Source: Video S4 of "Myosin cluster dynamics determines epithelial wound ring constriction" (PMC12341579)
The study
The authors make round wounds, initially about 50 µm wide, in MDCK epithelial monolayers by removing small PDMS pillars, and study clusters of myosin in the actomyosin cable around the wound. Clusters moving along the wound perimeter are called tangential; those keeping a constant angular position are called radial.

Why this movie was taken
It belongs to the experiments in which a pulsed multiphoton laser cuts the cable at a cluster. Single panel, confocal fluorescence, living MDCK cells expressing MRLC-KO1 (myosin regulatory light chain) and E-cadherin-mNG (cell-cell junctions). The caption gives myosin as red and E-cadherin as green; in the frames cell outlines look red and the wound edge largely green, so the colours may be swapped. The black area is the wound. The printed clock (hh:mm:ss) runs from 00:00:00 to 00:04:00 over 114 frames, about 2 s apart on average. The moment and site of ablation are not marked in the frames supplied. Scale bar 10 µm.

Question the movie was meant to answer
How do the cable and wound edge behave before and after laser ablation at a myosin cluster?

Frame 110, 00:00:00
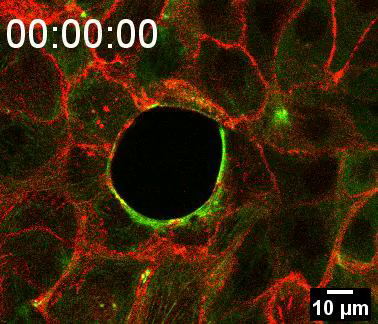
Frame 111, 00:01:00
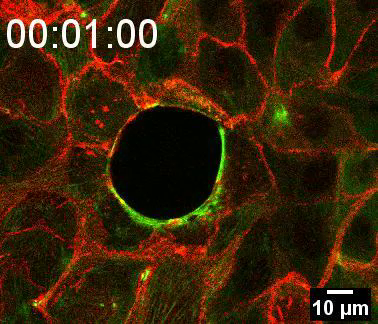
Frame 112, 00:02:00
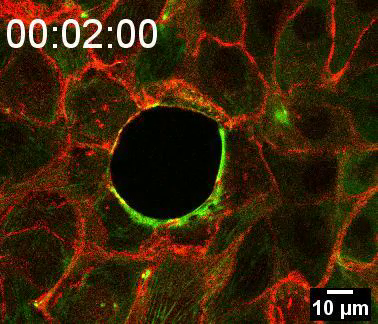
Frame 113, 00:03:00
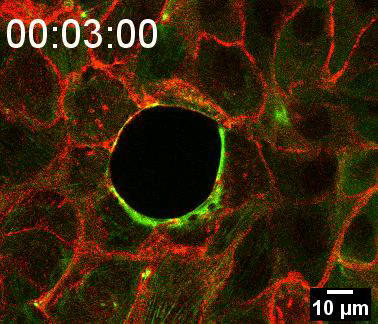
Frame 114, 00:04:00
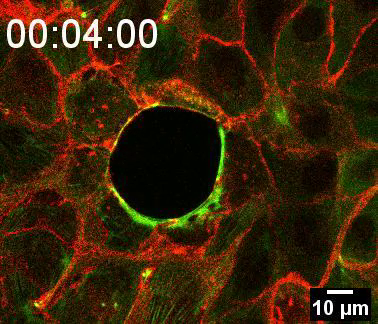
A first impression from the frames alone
Myosin recovery stops sharply at a cell-cell junction. Seen: by the last three frames the rebuilt MRLC and E-cadherin line is nearly uniform within the cut cell. It ends abruptly at the lower junction, beyond which the neighbour's segment is MRLC-poor. The ring has changed from a shared left-flank cable to a reversed pattern across this junction. Inference: myosin loading during repair may be controlled cell by cell (for example by local RhoA or calcium in the damaged cell) rather than by one tension equalised along the ring.

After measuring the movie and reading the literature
Uncut neighbour loses myosin while cut cell rebuilds
In one movie, after a laser cut the contractile cable in one cell at the edge of an epithelial hole, the next cell's uncut piece of cable faded over about two minutes and stayed dim while the cut cell rebuilt its own piece; a second cut did not show this fading.

Limits first: this is one event. Of four segments flanking the two cuts with a junction marker, one shows excess myosin loss. Tension, RhoA and calcium were not measured at this cut, and there is no sham cut or z-stack.

The cable around an epithelial hole is built from segments, one per border cell, joined at E-cadherin junctions. Here a laser removes the cable in one upper-left cell between frames 9 and 10. The first reader saw the cell rebuild a myosin line that stops at its lower junction, with the neighbour beyond it myosin-poor.

The contrast is real. The cut-cell to neighbour MRLC ratio was 0.42-0.45 just before the cut and 1.6-1.9 in frames 112-114. The description needs correcting: the rebuilt line is not uniform, and its end is 3.8 um wide, broader than three other junction steps in the same frames. Those three junctions already had steps before the cut, so unequal segments are ordinary here. The paper reports that clusters do not cross junctions.

Half of the reversal comes from the neighbour. In the two minutes after the cut its MRLC fell to 0.30 of the starting level while other cable segments fell to 0.62-0.73 through bleaching; its E-cadherin fell to 0.72. It is the deepest loss on the ring, but it grades into the cut cell's stub (0.41), and E-cadherin locally fell to 0.62, so the loss is not strictly junction-bounded and some focus change is possible.

The cause is open. Lost tension fits the timing and place. But the upper flank did not lose excess myosin (0.69), and the other cut, mmc6, shows no specific loss in its near flank (0.83 against 0.77 far away). There the bright and dim sides swapped before any cut (0.70 to 1.2), so spontaneous change is at least as likely. In mmc6 the rebuilt line also runs across one junction and only dips at another.

The first reader's cell-by-cell control remains plausible: in mmc8 RhoA rises on the gap side and hardly in the left-hand cell. Yet that left cell keeps a bright cable with low RhoA.

The source paper's ablation figures (Fig 1F-H, Fig 3) plot retraction and averaged recovery, not cells. The nearest opened test found neighbouring-junction myosin unchanged after cutting (PMC10022687). What is left as new is a single event. Deciding test: repeated and sham cuts, per-cell MRLC in z-stacks, and a second cut in the neighbour.

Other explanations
A) Spontaneous fading unrelated to the cut (about 0.4): neighbour MRLC had risen 157 to 211 in frames 1-7, so levels move by themselves. In mmc6 the near segment fell 183 to 130 BEFORE its cut, and the cut-site/near ratio passed from 0.70 (129/183) to 1.2 (158/130) without any cut; so a swap of bright and dim sides can occur unprovoked. Against: fall to about half within 2 min just after the cut.
b) Tension release (about 0.25): see best explanation.
c) Focus or tilt (about 0.2): possible at frames 7-8 and 109-110. Within the burst E-cadherin falls slightly more than elsewhere at 160-165 deg (0.62-0.64), so a partial contribution is not excluded; no z-stack.
d) Local RhoA or calcium loading in the damaged cell (first reader): untested here. mmc8 supports a RhoA rise on the gap side, but the left cell there keeps a bright cable at low RhoA (MRLC 205 to 161, RhoA 0.50-0.59). It could explain reloading (about 0.3) but not the neighbour's loss (about 0.1).
e) Bleaching alone: unlikely, the loss is about twice that of other segments.
f) Direct laser damage (about 0.05): about 20 um along the edge from the cut and unchanged in frames 10-14; the laser path is not recorded.
g) E-cadherin bleed-through at 200 deg: off-edge green rises only 24 to 52 over the red range, against 165-187 at the peak; a minor part.

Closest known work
Nearest opened: PMC10022687. Drosophila compartment-boundary junctions were cut and myosin followed on the remaining part and on the neighbouring junction; it stayed fairly constant, and tension is generated cell by cell. Same: cell-by-cell regulation and the neighbour test. Differs: opposite result for neighbour myosin; junctions, not a wound cable. It cites Fernandez-Gonzalez 2009 and Kobb 2017 (tension and myosin in Drosophila wound repair), neither opened, so tension-dependent loss may already be known there.
PMC12341579 (source, opened): same movie; junction-confined clusters and RhoA-led recovery; no per-cell comparison.
PMC7810754 (opened): MDCK extrusion purse-strings are discontinuous, contractile at individual junctions; no cut-and-rebuild comparison.
PMC13016479 (opened): review; actin-myosin around wounds is heterogeneous and regulated by tension and strain.
Left as new: one event of an uncut neighbour losing MRLC in an MDCK wound cable while the cut cell reloads.

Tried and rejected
First radial profile missed the thin late line in the cut cell; replaced by an edge-following maximum. First mmc8 MRLC profile used the RhoA mask, offset from the MRLC edge, and gave a false dim left cable; redone. RhoA values are read back from a colour map that includes the displayed scaling and are approximate. Repeat test in mmc6 failed: the near segment (185-200 deg) kept 0.83, the top flank 0.77 and a far segment 0.77; the left 150-180 deg segment fell to 0.59, but so did the distant bottom (0.62). The near segment's later fall (147 to 84) continues a pre-cut decline and is not counted. Ten literature searches found no report of the reversal, but Kobb 2017 could not be found in the searchable set.

